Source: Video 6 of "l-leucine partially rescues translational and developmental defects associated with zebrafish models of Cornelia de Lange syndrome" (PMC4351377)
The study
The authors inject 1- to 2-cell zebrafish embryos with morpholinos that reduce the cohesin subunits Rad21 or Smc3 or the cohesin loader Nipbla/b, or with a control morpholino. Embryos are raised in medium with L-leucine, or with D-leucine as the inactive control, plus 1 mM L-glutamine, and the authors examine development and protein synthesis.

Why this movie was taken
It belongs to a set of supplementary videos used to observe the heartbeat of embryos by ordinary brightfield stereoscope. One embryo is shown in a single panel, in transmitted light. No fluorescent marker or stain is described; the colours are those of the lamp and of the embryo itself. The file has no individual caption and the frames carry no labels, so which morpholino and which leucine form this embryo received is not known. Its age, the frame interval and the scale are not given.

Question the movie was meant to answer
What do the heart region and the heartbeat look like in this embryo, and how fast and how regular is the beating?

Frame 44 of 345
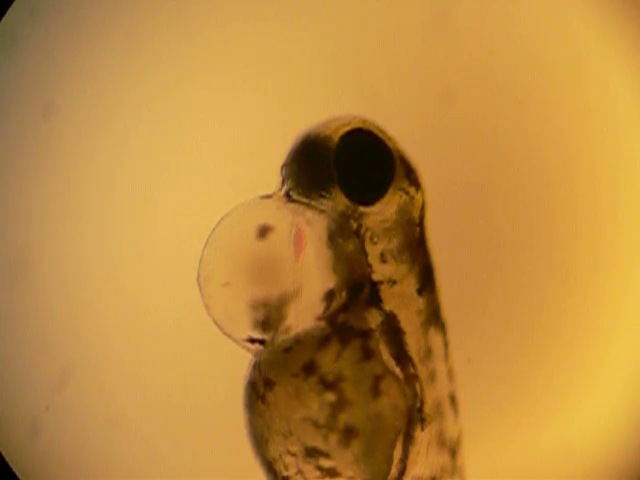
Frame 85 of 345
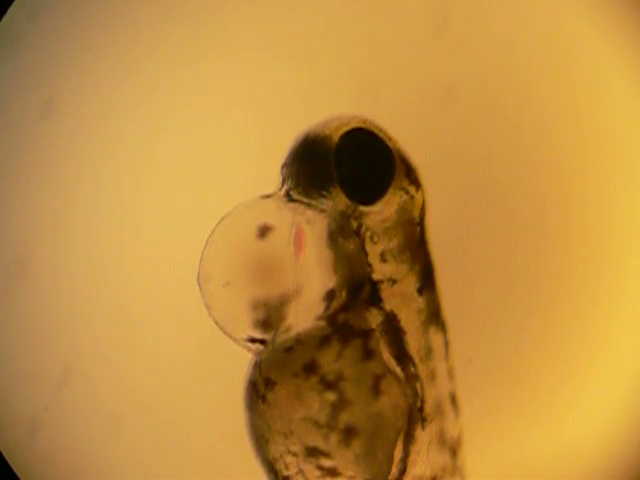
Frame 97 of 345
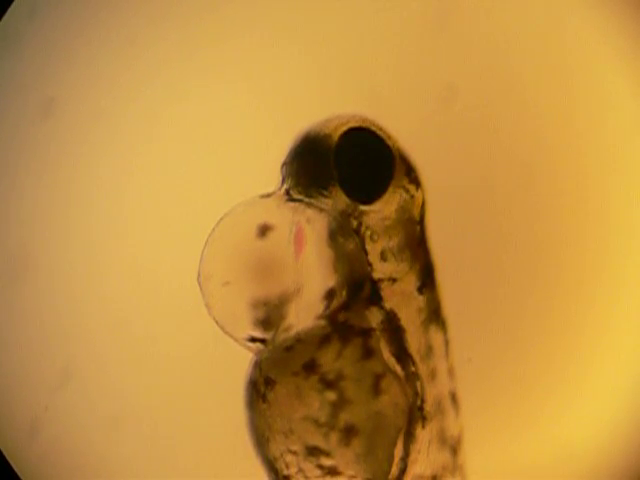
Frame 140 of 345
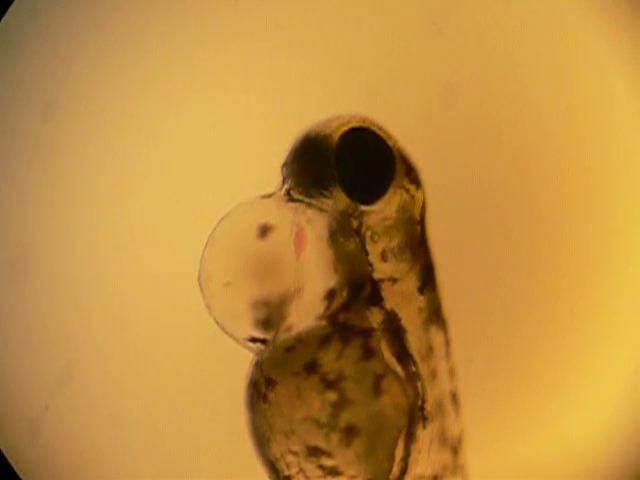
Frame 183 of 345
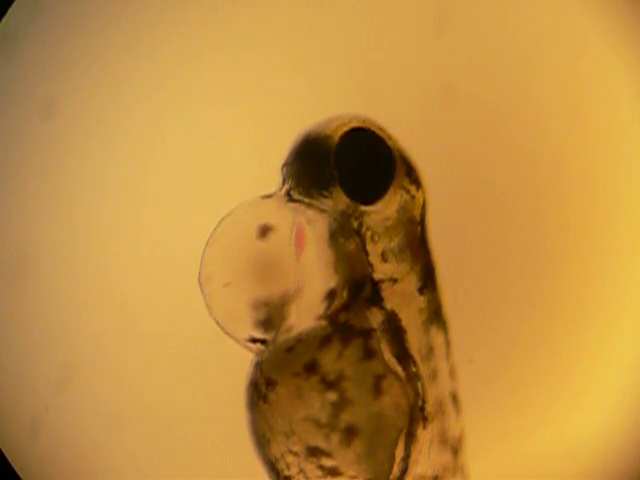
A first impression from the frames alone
Each beat moves red cells toward the yolk, opposite to normal outflow. Seen: in twelve beats the yolk-side tip of the pool lengthens by about a tenth of the pool or less and then recoils, while the jaw-side part narrows slightly. Known: normal contraction runs from the venous to the arterial pole and ejects blood beneath the jaw. Inference: the wave may start at the arterial end, normal contraction may push blood back through poor valves against a closed or narrow outlet, or an unlabelled neighbouring segment may shorten and tug this one lengthwise. A reversed wave would be a conduction phenotype rather than simply weak muscle.

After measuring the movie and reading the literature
Blood pool tugged yolkward in twelve heartbeats
In one swollen, thread-like zebrafish heart, the trapped blood stretches slightly toward the yolk at each of twelve slow beats and springs back, but the timing of the movements fits a beat starting at the inflow end better than a reversed one, without proving it.

What could not be done comes first. No wall or calcium imaging exists for this embryo, no shuffled-beat null was run for the order of movement, and the order was not reproduced in another movie. Direction of the wave is therefore an inference from one embryo of unknown treatment.

The heart is a thin straight thread crossing a hugely swollen pericardial sac, with a spindle of red cells near the jaw. The first reader's observation holds in 12 of 12 beats: every 27.3 frames (SD 0.75) the yolk-side tip lengthens by about 3 px on a 28-37 px pool and recoils. Nearby tissue stays within about 0.1 px. The jaw-side narrowing is small, at most about 6%.

The title's suggestion of blood moved backward is only partly borne out. Both ends of the pool shift yolkward, so it is dragged and stretched. Red content does not fall during the advance; it rises 2.4%, then falls during recoil, so a few percent of ejection, or an optical effect, remains possible.

On timing, the thread nearest the yolk peaks before the pool in 11 of 12 beats, before the tip in 9 (2 ties, 1 later), and before the jaw end in 8 (2 ties, 2 later). This favours a beat that starts at the inflow side and tugs the blood-filled part, one of the options the reader listed. Against it: thresholded onset does not separate the yolk segment from the tip (1 earlier, 6 ties, 1 later), the jaw end is not cleanly last, the yolk-side shift is a third of a pixel, and compression may distort onsets. Chamber identity and active contraction are assumed from position. A small regurgitant push and a reversed wave are less likely but not excluded.

Movie 7, another thread-like heart, shows a larger yolkward jerk in all 10 events measured, every 19-24 frames. There the jaw-end blob creeps yolkward before the thread changes and jaw-side segments rise about one frame early, which leans against an inflow-first order. Movie 4 gave no clear beat. Movie 5 shows only alternating chamber patches. Movies 1 and 8 were viewed only.

The paper reports edema, malformation and slow heartbeat and plots only the share of slow hearts (Figs 1 and 2). The nearest paper opened, on nipbl-deficient zebrafish, describes unlooped beating hearts with edema and poor circulation; string-like hearts and early reversing flow are also in print. What is left is a small mechanical detail of a failing heart.

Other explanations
1) Jaw-side contraction pushing blood back past a poor valve or narrow outlet, about 0.2. For: jaw-side narrowing coincides with tip advance; onset does not put the yolk segment ahead of the tip (6 of 8 ties); reversing flow before valves form is published (PMC2773122). Against: the jaw end itself shifts yolkward, and no red cells are seen to leave the tip. 2) Reversed arterial-to-venous wave, about 0.15. For: tip moves yolkward; the jaw end peaks before the pool on per-beat average; in movie 7 the jaw-end blob creeps yolkward about 3 px before the thread nearer the yolk changes, and jaw-side segments rise about one frame earlier. Against: yolk segment peaks before the jaw end in 8 of 12 beats, later in 2, and jaw-end onset never precedes it in the 6 beats where both are detected. 3) Passive stretch with a silent blood-filled segment: a sub-version of the best explanation, not separable here. 4) Drift, compression or detector artefact as the source of the movement, under 0.05: still tissue controls and 12 regular events; compression could still distort onset order. Remaining probability: undetermined.

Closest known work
Nearest: PMC3201921 (opened by passages): nipbla/b morphants with beating but poorly looped hearts, pericardial edema and circulation defects. Same model and weak pumping; the passages read do not describe movement of trapped blood or wave direction. PMC2773122 (opened): normal embryos have reversing flow at the AV canal before valves form; same direction of movement, but free flow in looping hearts. PMC3240621 (opened): dioxin-exposed string-like, in-line hearts with edema and reduced flow; same shape, other cause. PMC9545960 (opened): cohesin-related sgo1 mutant with slow heart and reduced output; wave direction not in the passages read. Left as new: only the small measured yolkward stretch of a trapped pool in one embryo of unknown treatment.

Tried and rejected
Frame duplication: none. Whole-body drift: tissue controls still. Constant red content: rejected, it rises 2.4% at the tip extreme and then falls. Clean yolk-to-jaw order in every beat: rejected (counts above). Movie 4 as a repeat: no consistent period. Movie 5 lag: strongly anti-phase patches, period 10.7 frames, cannot say which leads. Movie 7 order: within about a frame, jaw-side slightly earlier, not decisive. Per-beat order null by shuffling: not run, call limit. One registration script failed and was rewritten.

